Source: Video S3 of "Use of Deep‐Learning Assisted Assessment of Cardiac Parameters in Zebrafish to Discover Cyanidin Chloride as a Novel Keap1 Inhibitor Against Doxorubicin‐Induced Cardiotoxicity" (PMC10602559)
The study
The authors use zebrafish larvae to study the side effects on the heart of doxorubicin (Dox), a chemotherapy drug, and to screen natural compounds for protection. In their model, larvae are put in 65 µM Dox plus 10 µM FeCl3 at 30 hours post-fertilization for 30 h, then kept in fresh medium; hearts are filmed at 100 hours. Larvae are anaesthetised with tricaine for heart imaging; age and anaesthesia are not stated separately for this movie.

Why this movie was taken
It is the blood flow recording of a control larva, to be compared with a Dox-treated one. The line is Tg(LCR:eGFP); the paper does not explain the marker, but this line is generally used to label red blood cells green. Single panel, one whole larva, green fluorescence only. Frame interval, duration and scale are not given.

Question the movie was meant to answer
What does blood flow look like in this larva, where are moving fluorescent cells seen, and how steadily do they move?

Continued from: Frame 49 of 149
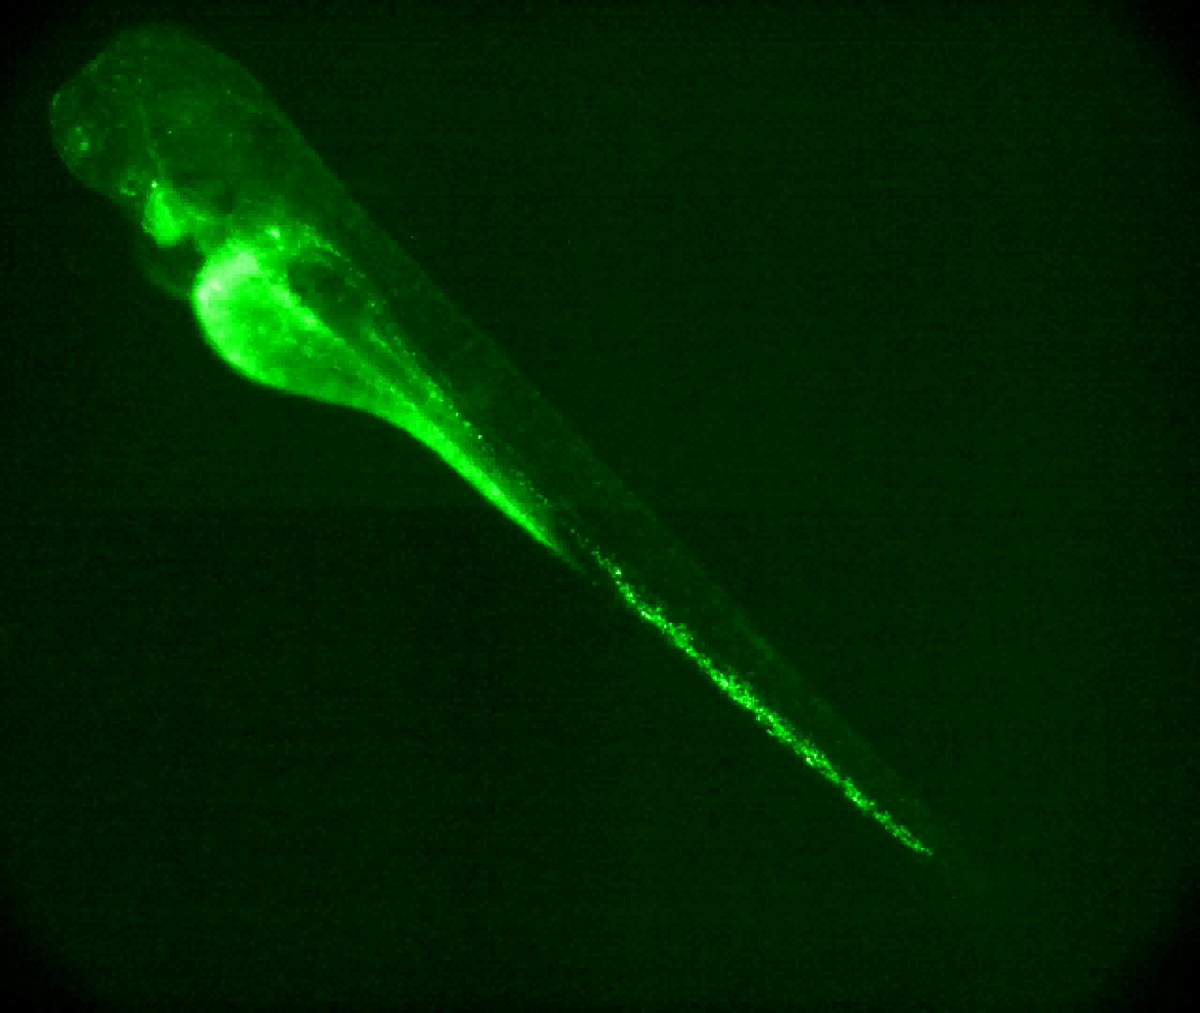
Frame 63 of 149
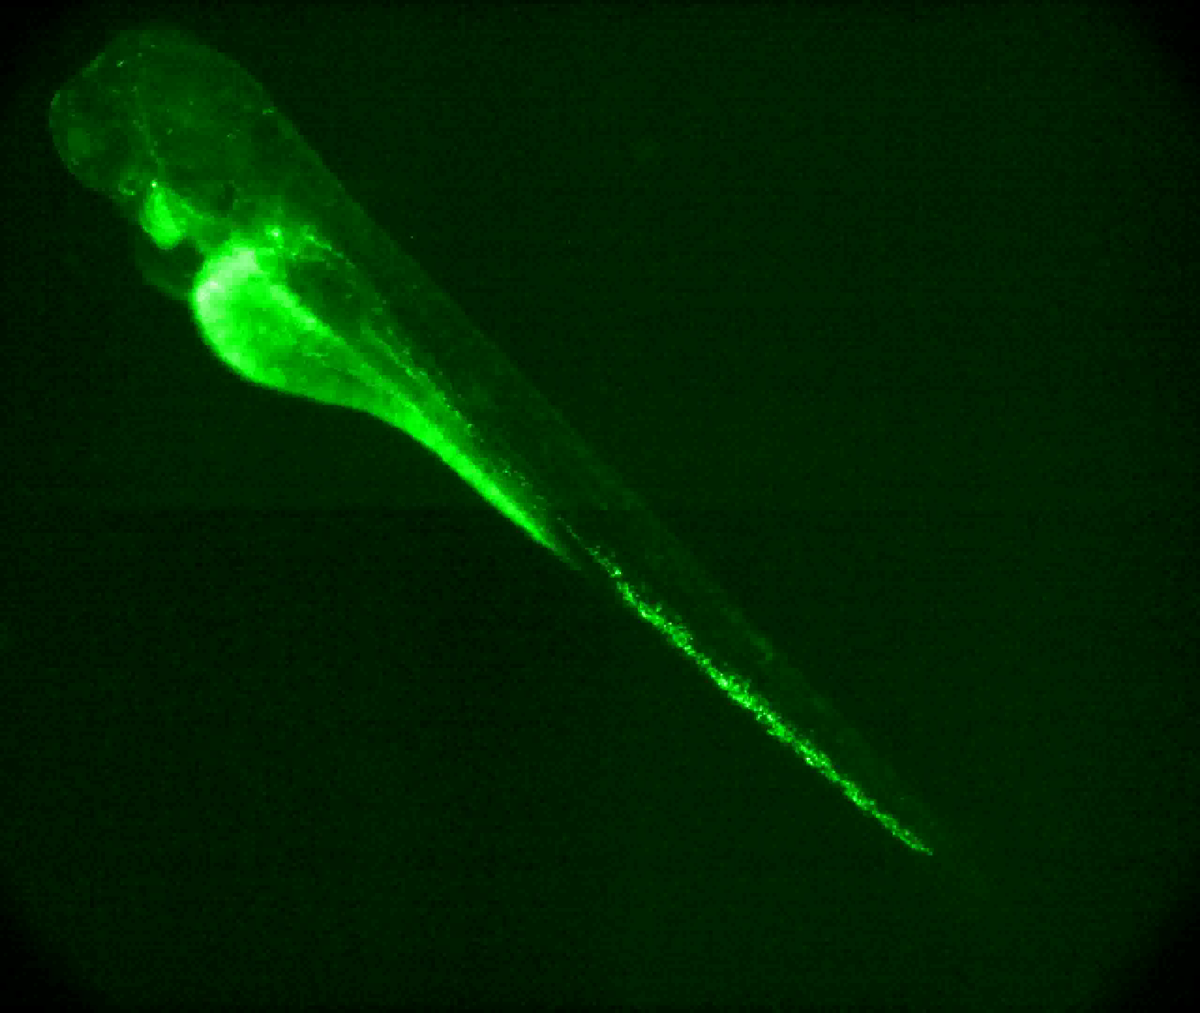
The heart passes through one more beat: its blood pool is short at first, fills by about frames 52 to 56, and is emptied again by about frame 60, staying short to the end. The filling follows the previous one by about 12 frames, so the rhythm is being maintained. The fillings look smaller here while the larva is slightly displaced, so a change in view could explain this without weaker pumping.

Red cells in the posterior cardinal vein continue headward. Of the bright pair that began farther tailward beside the extension, the leading cell is now near the start of the yolk extension and its partner follows behind it along the same row. A finer scatter farther along the extension is the train coming up behind them. Sparse cells on the dorsal track move tailward around frames 54 to 60, as expected in the aorta.

The row on the yolk flank is discernible again late on, so its earlier fading was not lasting loss of gut perfusion. The lens spots fade, and the tail band changes little.

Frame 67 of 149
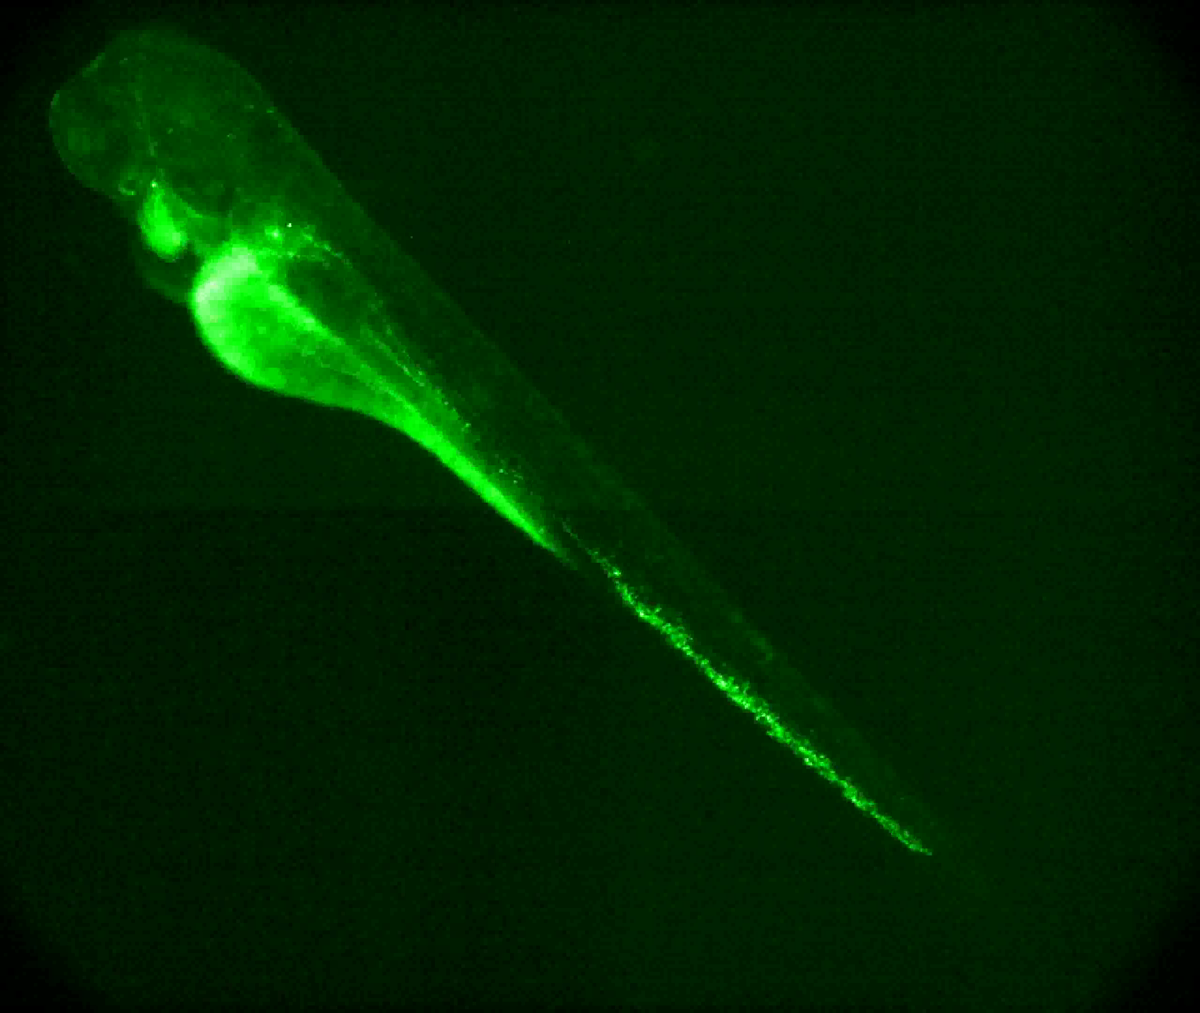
The heart fills over this interval: its labelled blood pool starts short, is longer one frame later, and ends as an elongated drop whose tailward end reaches farther into the pericardial space. The bright point at the headward tip stays put, so the pool extends at its free end. The lengthening is continuous from frame to frame, so this is one filling phase, probably of the ventricle.

Red cells in the vein beside the yolk extension become a few distinct specks on one track that seem to hold position over so few frames. They are not lodged: the same row is advancing headward, only slowly, by about 1% of body length or less per heartbeat in this stretch.

A very bright speck appears at the end above the front of the yolk, among the vessels there. It could be a passing red cell or a detector spike, and a single appearance cannot settle which. The yolk-flank row and tail band persist.

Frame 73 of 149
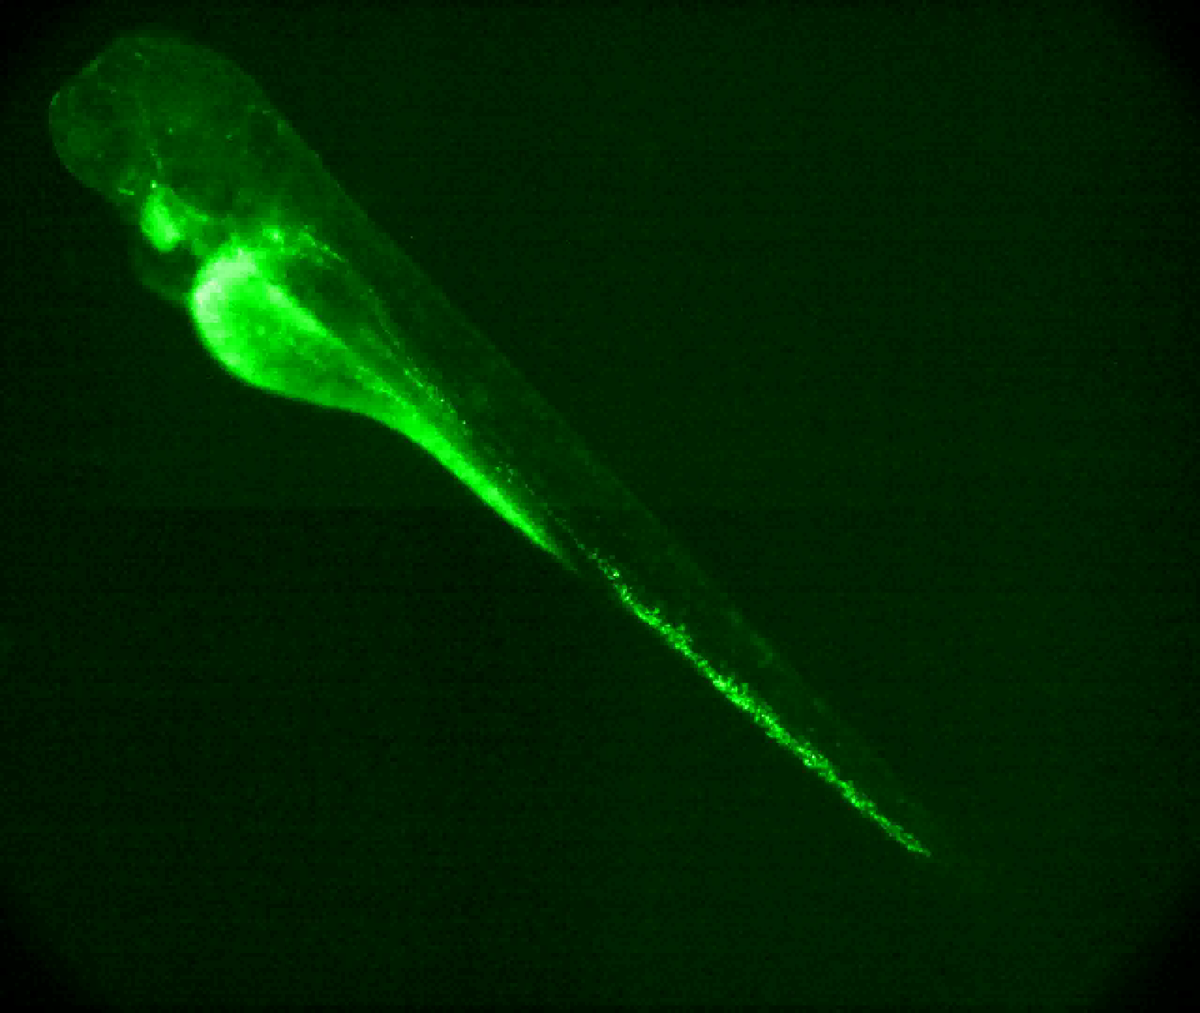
The heart goes from filled to emptied. Its labelled blood pool remains a long drop until about frame 69, starts shortening by frame 70, and is short and more angular at the end, while the bright point at the tip stays in place. The shortening begins before the image is refreshed with sharper detail, so it is a real contraction and not a redraw.

Red cells continue through the trunk in both directions. The small group beside the yolk extension creeps headward with the rest of the venous row, and the two bright cells keep their order. On the sparser dorsal track, cells step tailward around frames 66 to 71, faster than the venous train, as expected in the aorta.

The very bright speck above the front of the yolk is already gone, consistent with a passing cell or a detector spike. Specks also line the vessel curving over the dark oval, probably the swim bladder. The tail band shows no change in density.

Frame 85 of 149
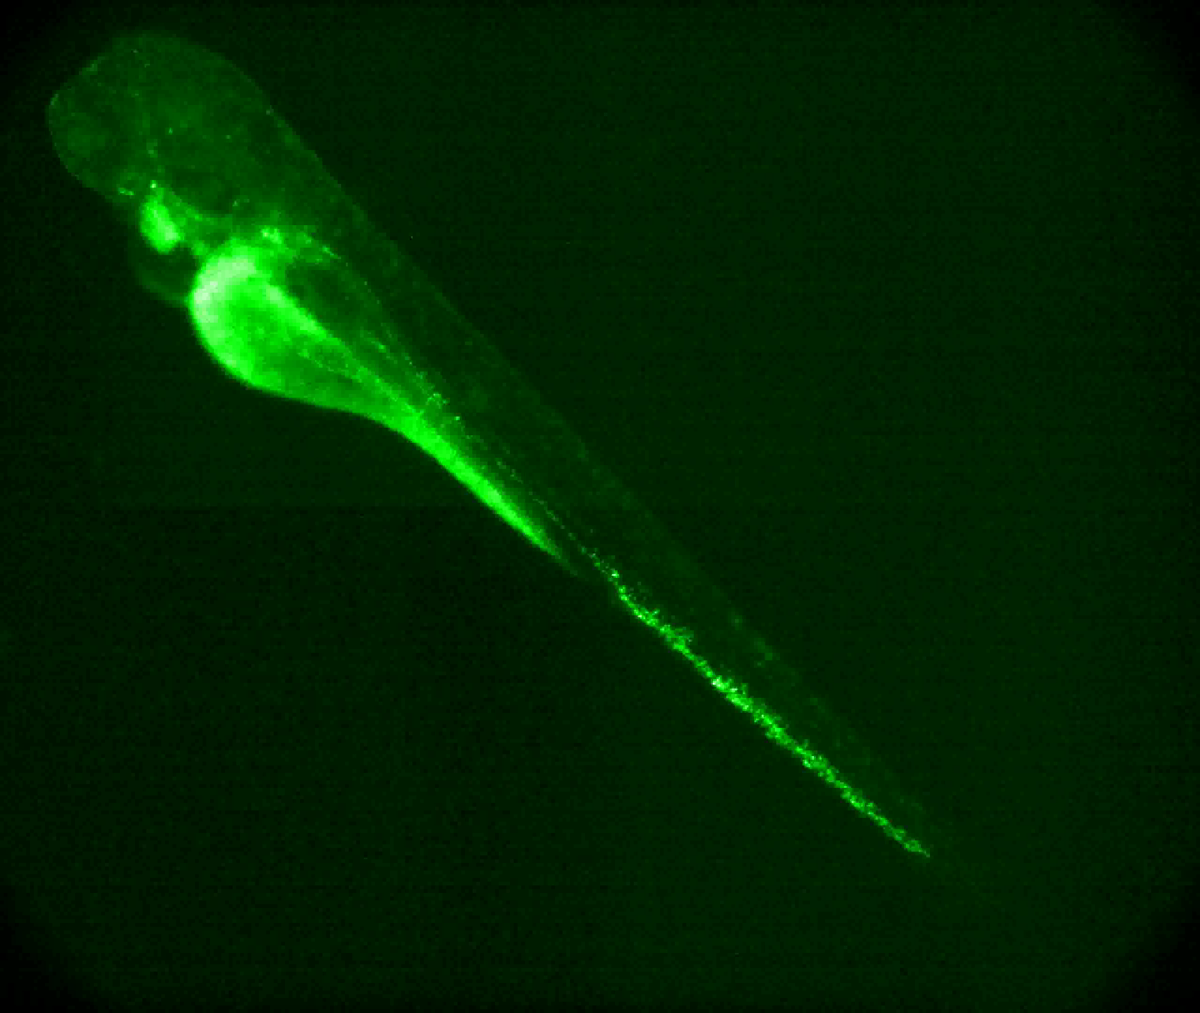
The heart completes another beat: its labelled pool starts short, lengthens to a full drop with a brighter tailward end around frames 78 to 81, then shortens from frame 82 and is narrow by the end. The decline starts several frames before fine detail is refreshed, so the angular outline is genuine emptying. The filling again comes about 12 frames after the previous one.

Red cells in the vein keep moving slowly headward. The bright specks near the start of the yolk extension appear nearly fixed over a few frames, but they advance by a little under 1% of body length during the interval, and the finer train behind them moves faster. Cells therefore slow as they come forward into this stretch, perhaps because the vessel widens or branches there.

A fine, single-file row links the trunk to the tail band, carrying cells forward from the tail into the cardinal vein. The yolk-flank row persists, and the tail band itself hardly changes.

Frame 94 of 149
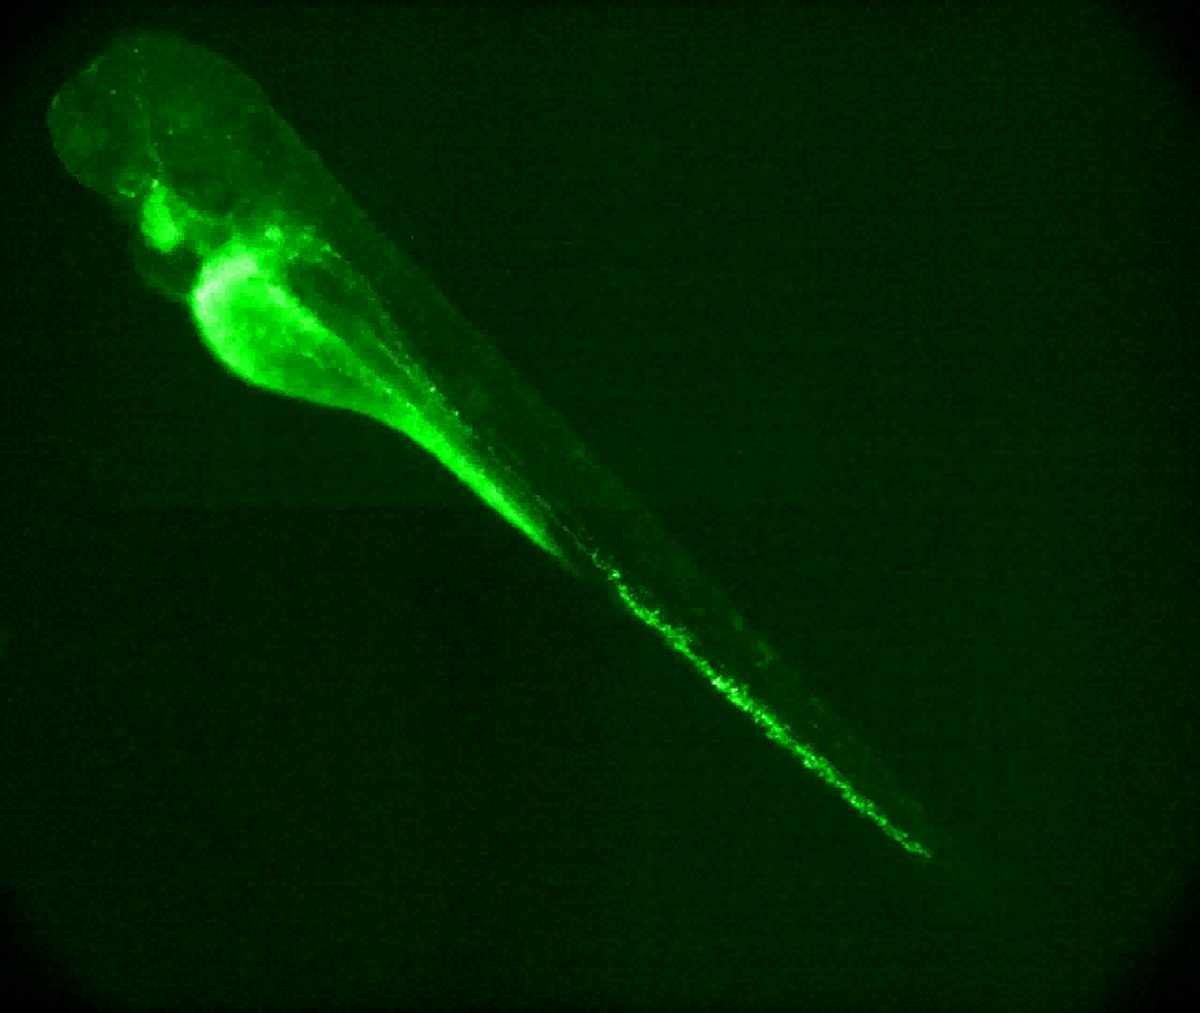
Red cells keep returning toward the head through the trunk, and they now outline a longer stretch of one venous path. The row curving over the probable swim bladder, patchy at the start, becomes an almost continuous beaded line from mid-interval and runs down to the start of the yolk extension. Cells on it move headward, slowly, so this is probably the forward continuation of the posterior cardinal vein; sharper detail probably helps it show, so flow need not have increased.

The heart's labelled pool fills and empties once more: it is short at first, becomes a fuller, longer drop around frames 90 to 93, and is already shorter at the end. The pool now appears joined to the bright point at its headward tip, which fits blood spanning the two, although one frame cannot show ejection.

A fine line running from the heart region into the head is also clearer, probably a perfused head vessel. The tail band and its link to the trunk persist with little change.

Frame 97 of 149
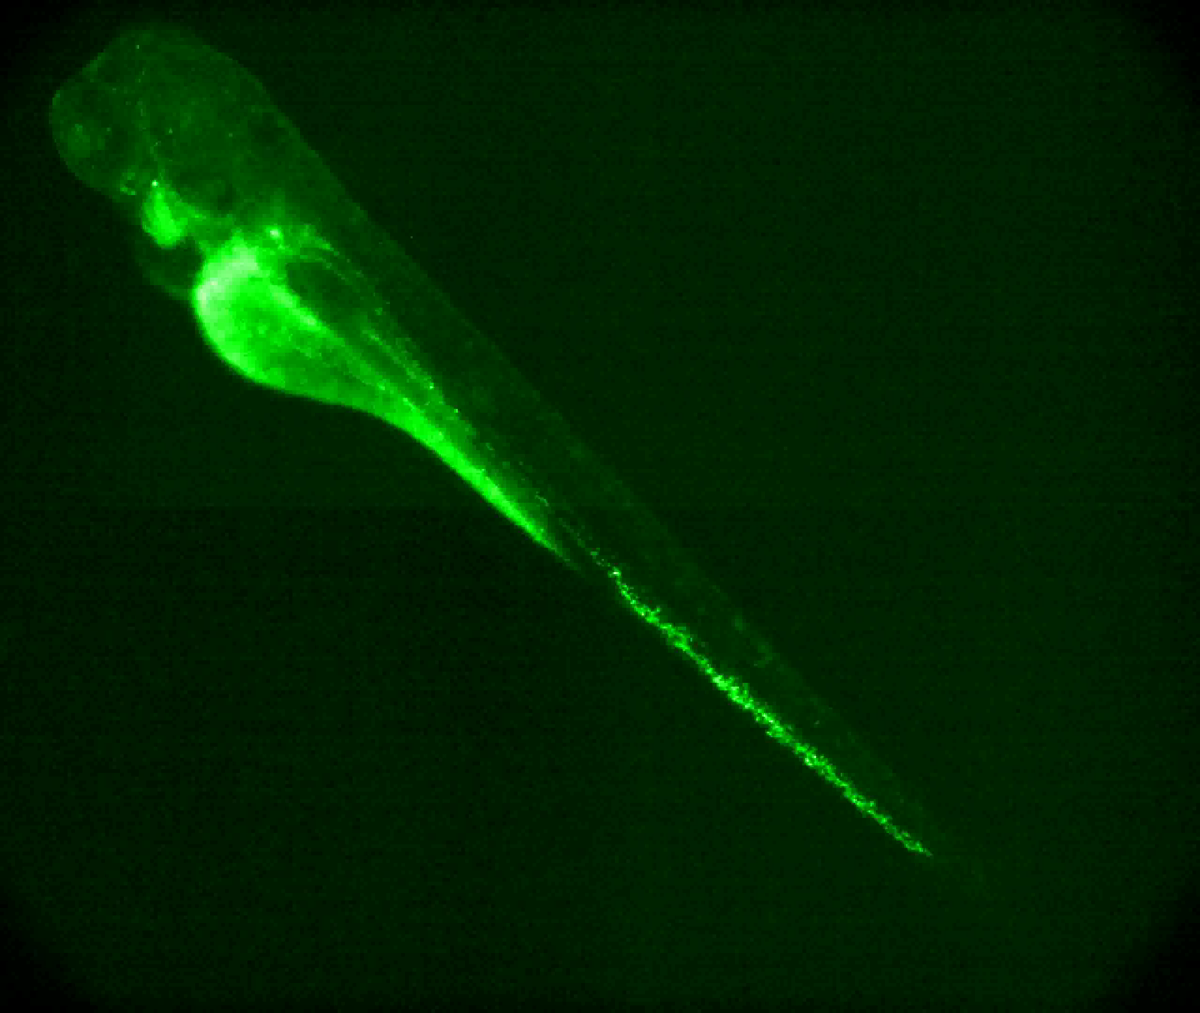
Red cells keep creeping headward through the trunk vein. The beaded row over the probable swim bladder breaks up toward its headward end, while behind it cells form two closely spaced rows, probably neighbouring vessels or the two sides of one wider vessel. Near the start of the yolk extension the two bright specks look fixed, but they are the same pair that has been travelling in order along the row. At their present speed they should cover only a fraction of a percent of body length in three frames, so slow flow explains the hold without lodged cells.

The heart's labelled pool is in its emptied phase throughout and ends slightly smaller, with the point at its tip fixed. The larva begins another small shift at the end, which makes the last outline less certain.

A bright spot among the vessels above the front of the yolk persists throughout, so it is a fixed source or a constantly filled junction rather than a passing cell. The tail band shows no change.

